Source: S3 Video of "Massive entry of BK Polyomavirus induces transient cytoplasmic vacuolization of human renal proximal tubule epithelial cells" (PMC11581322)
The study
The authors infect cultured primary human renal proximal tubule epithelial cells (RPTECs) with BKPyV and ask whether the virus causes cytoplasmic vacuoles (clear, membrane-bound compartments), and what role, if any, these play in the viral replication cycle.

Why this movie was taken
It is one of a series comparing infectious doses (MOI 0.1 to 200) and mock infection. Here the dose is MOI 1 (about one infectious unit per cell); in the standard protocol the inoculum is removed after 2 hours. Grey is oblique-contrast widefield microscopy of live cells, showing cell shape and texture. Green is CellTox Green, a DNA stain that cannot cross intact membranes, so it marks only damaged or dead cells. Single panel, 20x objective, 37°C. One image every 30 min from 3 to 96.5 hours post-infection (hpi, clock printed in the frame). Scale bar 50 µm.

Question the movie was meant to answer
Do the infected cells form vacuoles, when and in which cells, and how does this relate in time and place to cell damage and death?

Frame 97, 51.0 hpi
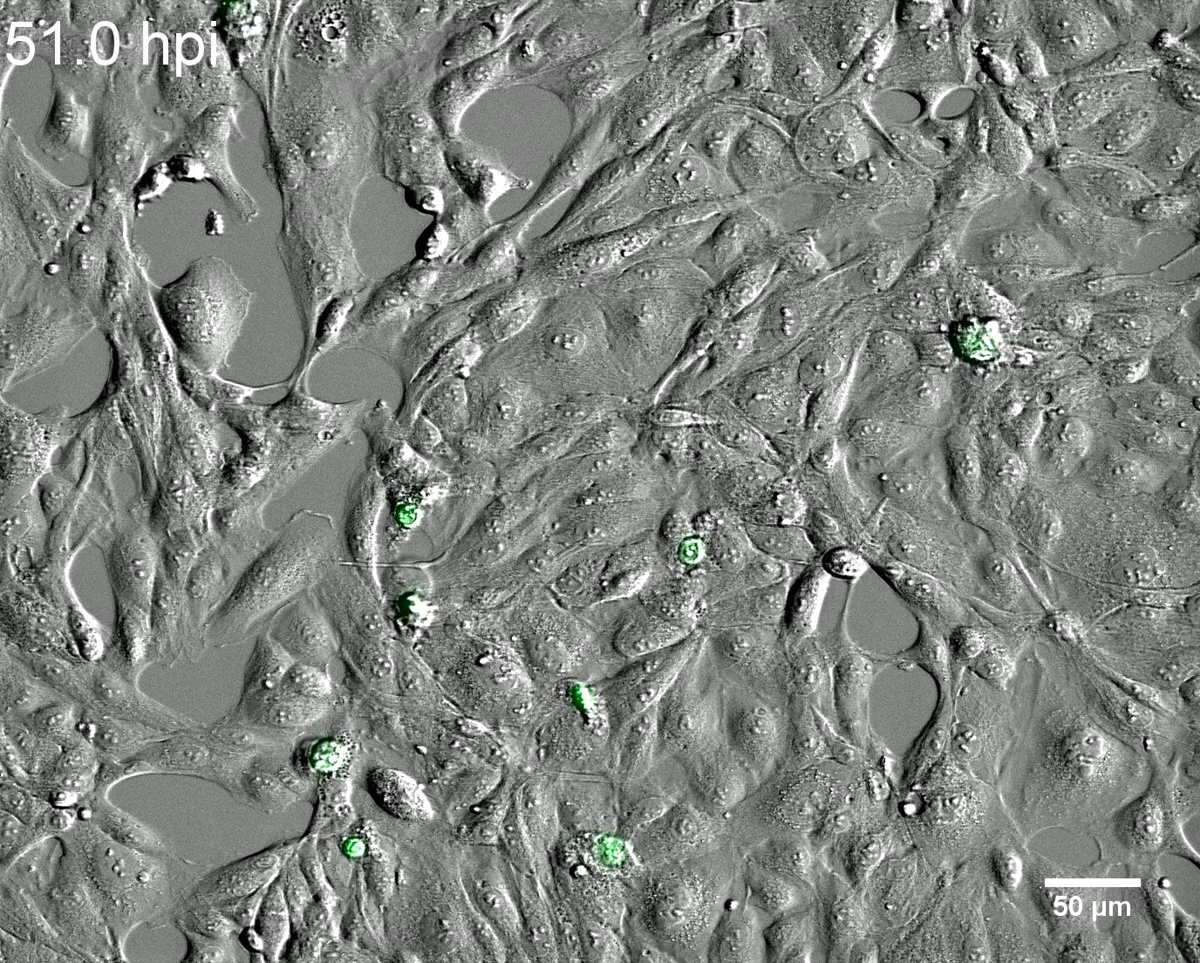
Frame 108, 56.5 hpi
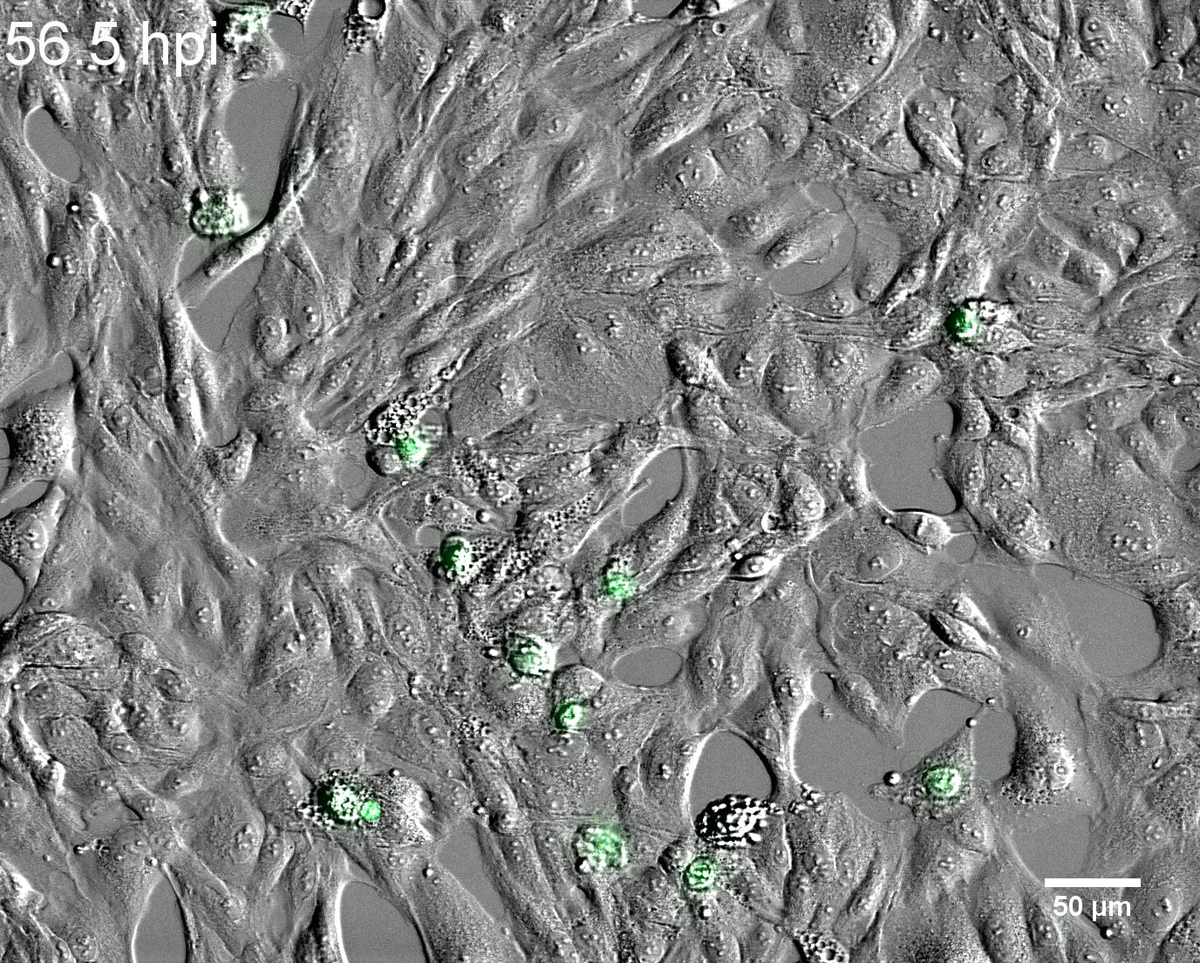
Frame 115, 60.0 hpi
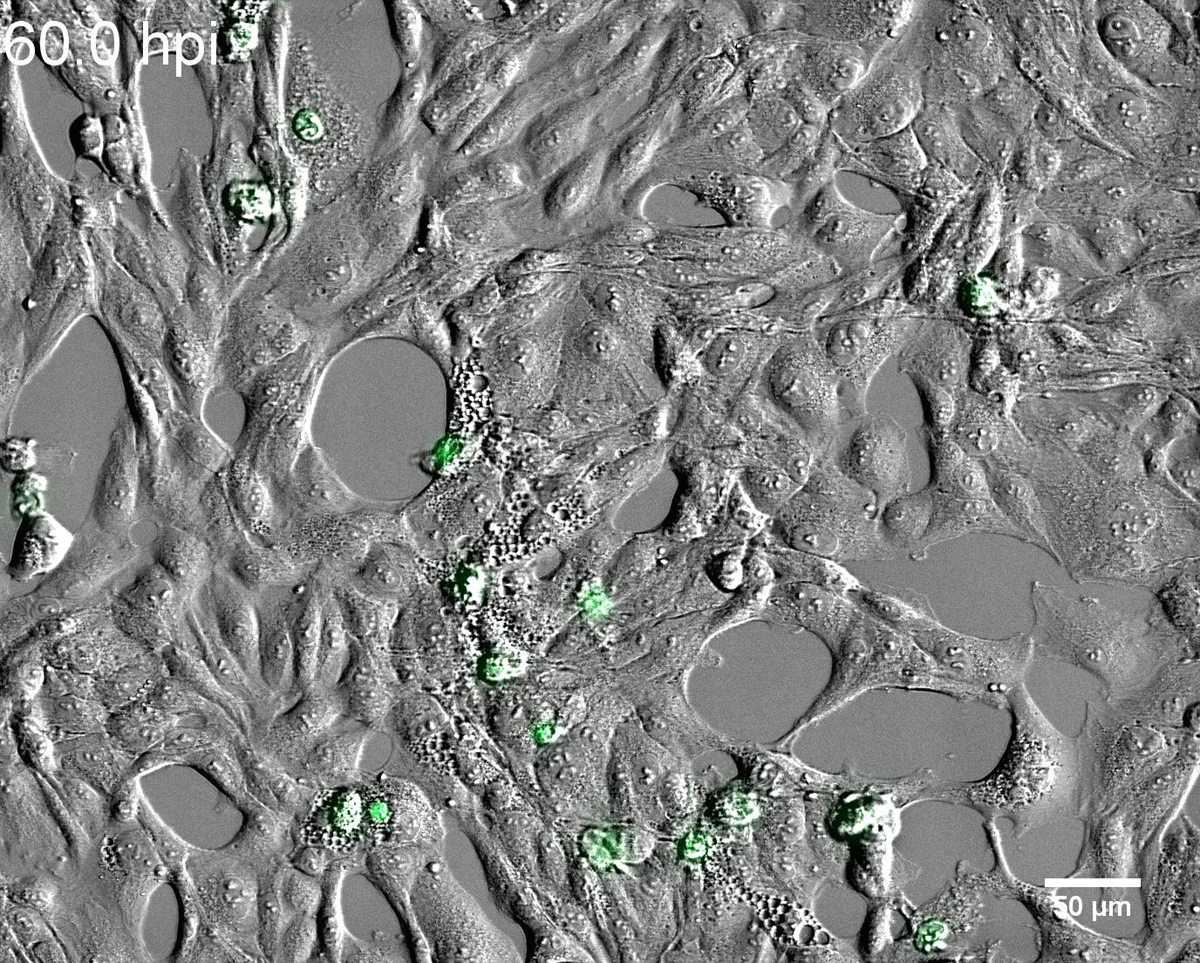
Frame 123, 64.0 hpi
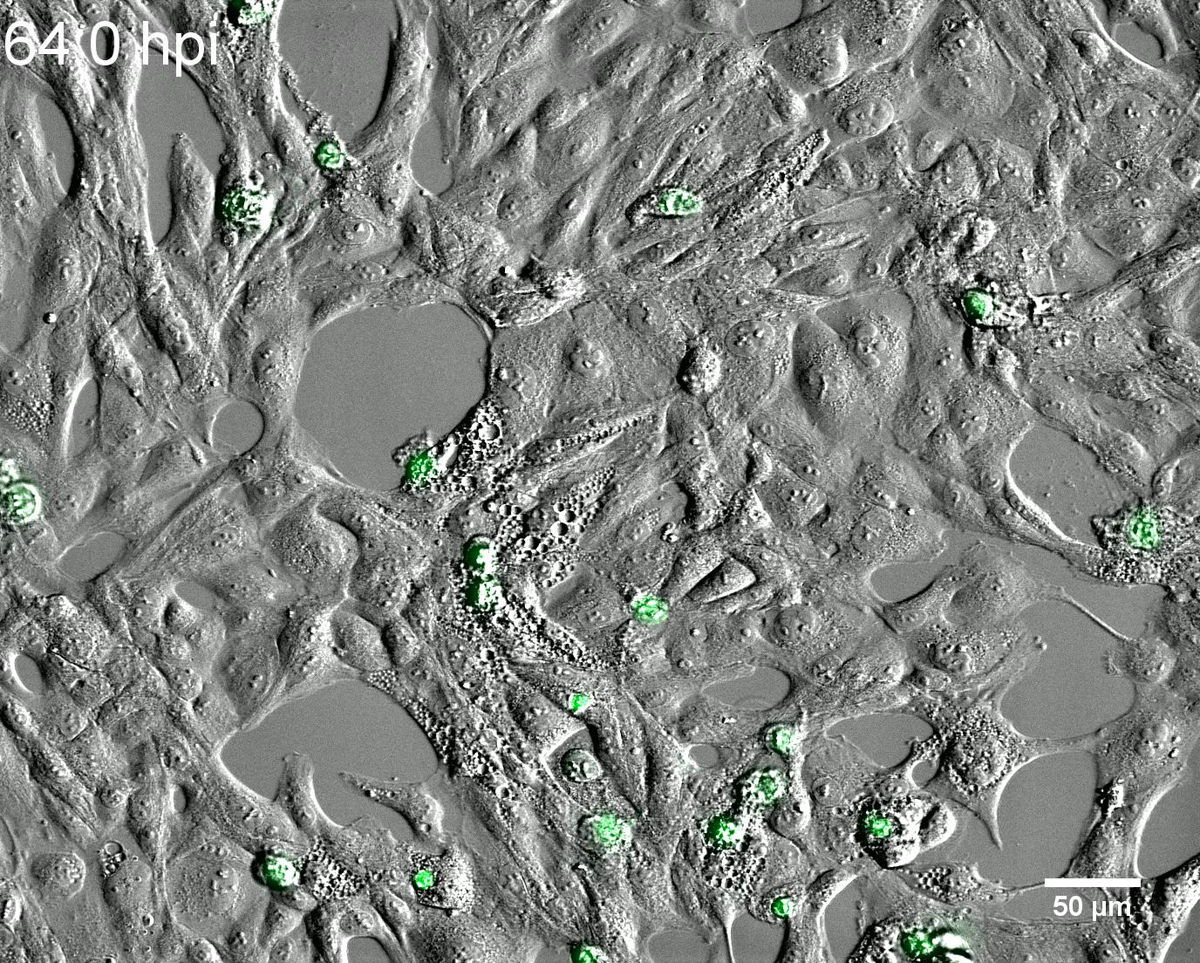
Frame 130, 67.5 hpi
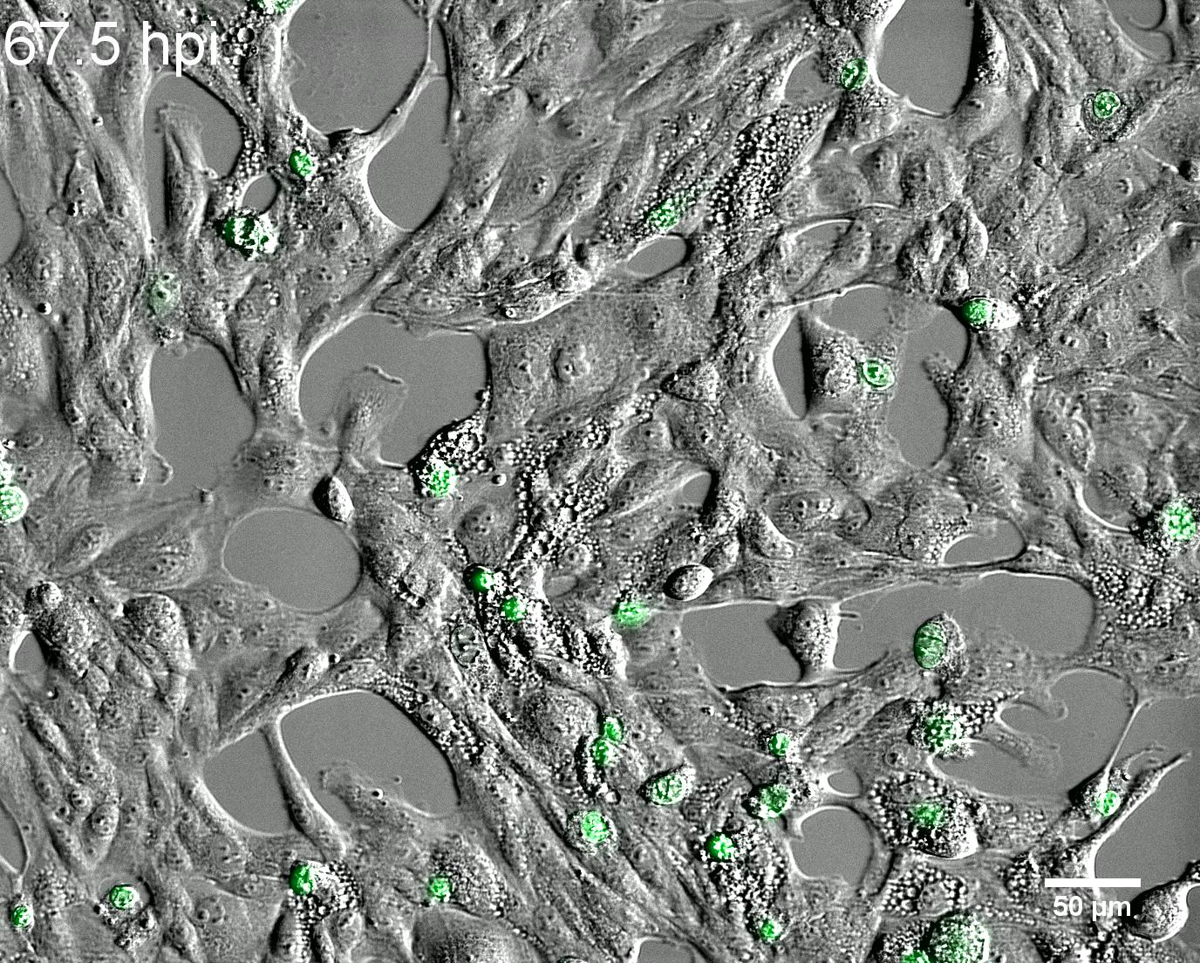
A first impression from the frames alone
Not every corpse seeds foam: some early dead cells sit among smooth neighbours for many hours. Seen: two or more bodies in the lower-left sheet are stained by 48-51 hpi and stained bodies remain in that area, but the elongated cells around them look largely smooth at 56.5, 64, 70 and 79.5 hpi. In the same interval, bodies left of centre, in the upper sheet and at lower right become surrounded by foam. Inference: a corpse as such (debris uptake, engulfment or danger signals) is not sufficient. The seeding corpses may be those that held progeny, while the others died uninfected, early in infection or by a route that retains virus. Corpse identity was not tracked in every frame, and bodies may drift.

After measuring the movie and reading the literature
Not every dead infected cell triggers neighbours' vacuoles
In one movie of virus-infected kidney cells, 3 of the 9 earliest usable dead cells stayed among largely smooth neighbours for about 15 hours or more while most others soon touched vacuole-filled cells, but the lower-left bodies the first reader named were not among the three.

Two tests this claim needs could not be run: virus content of each tracked corpse, and laser-killed uninfected cells. The cause is therefore untested, and the first reader's own example fails.

When a BK-virus-infected kidney cell dies, cells touching it usually fill with vacuoles. The reader proposed exceptions in the lower-left sheet. At close range both early bodies there (stained from 46.5 and 50.5 hpi) have vacuolated touching cells by about 53-56 hpi and share one foamy rim. The rim is one cell wide, which explains why it looked smooth in whole-field stills.

Elsewhere the exception is real. Of 9 usable bodies stained by 53 hpi, 3 (T0, T5, T6) stay among largely smooth neighbours for about 15 h or more, 1 is unclear and 5 touch foamy cells. On a texture score the three took 15-22.5 h to reach 20% foam, against 2.5-9.5 h for T2, T4, T7 and T9. The clearest case is a pair 44-67 um apart in one sheet: one body touches a packed cell, the other stays largely smooth for 25 h, with some fine beading. At MOI 0.1 it is 1 of 10 corpses; at MOI 10, 3 of 16 by score, one convincing by eye. None of 8 mock corpses viewed shows clear foam, though one scores 0.28 late, from granular debris.

Several measurements cut against a clean split. The score misses thin rims, delays shift with threshold, T5's tight ring rises to 0.41 from granules or beading, scoring by eye was unblinded, and after 65 hpi nothing can be read.

So a corpse is not sufficient. The paper implies this already: mock cells do not vacuolate, and an antibody reduces late vacuoles with no significant change in death. It says vacuoles 'typically' surround lysed cells; in what I read the exceptions are not counted, but S8 Fig was unavailable. The count is all that is new.

Unequal virus delivery is the likeliest cause (about 55%): vacuoles need a massive dose and BKPyV-infected cells are unequal in viral protein, as HSV-1 cells are in yield. That non-seeders were uninfected or died too early is undecided: several have swollen, ring-stained nuclei like seeding corpses, and stain area predicts nothing. Less responsive or exchanged neighbours and bodies lying off the sheet remain open rivals. End-point VP1 on tracked corpses would decide.

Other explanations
1) Neighbours differ rather than corpses: uptake ability, or exchange of neighbours as cells migrate, so none accumulates enough virus. For: foam is patchy cell by cell and cells stream past T5. Against: T5 and T12 share a sheet (one pair only). About 25%; not excluded.
2) Geometry: some bodies lie above or below the sheet (green out of focus for T5, T6, S4-4) and shed into medium. About 12%; may combine with the first explanation.
3) Measurement or tracking artefact: the score has known misses (T2, S2-8), but T5, T12, S4-4 and S2-2 were followed by eye. About 5%.
4) Debris or danger signals suffice, with variable delay: disfavoured by mock corpses (0 of 8) and the paper's antibody result. About 3%. Mock deaths are few and often look like a different kind of death (blebbed, refractile), so this is not a full exclusion.

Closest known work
Nearest: PMC11581322 (source, opened in passages): same phenomenon, same population conclusion; what is left as new is only the per-corpse count of exceptions to 'typically'. PMC10269497 (opened in passages): single BKPyV-infected cells are heterogeneous in TAg, DNA and PML; no deaths followed, no effect on neighbours. PMC12455958 (opened in passages): HSV-1 yield per cell spans three orders of magnitude and about half the assayed cells gave no detectable progeny; different virus, same principle of unequal producers. PMC10491296 (opened in passages): BKPyV in polarized RPTECs, CellTox imaging, late lysis and shedding; no per-corpse neighbour analysis in passages read. PMC4807364 and PMC7650553 (abstracts only): SV40 VP1-GM1 binding and Ras-MAPK in vacuolization.

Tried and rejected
The reader's lower-left example: rejected at close range. Nuclear green area as predictor of seeding: no relation. Death time as predictor: same sign at all settings but p above 0.05 in several and confounded by rising background. Wide ring (28-65 px): misses one-cell rims such as T2/T8; the 22-58 px ring still misses some. Corpses after about 65 hpi: unreadable because of field-wide foam. Tracks T3 and T14 (under the clock) and T19 and T23 (re-detections of T8 and T2) left out. First script failed on a missing module. Not run: blind scoring, virus readout, laser-kill control, S1.

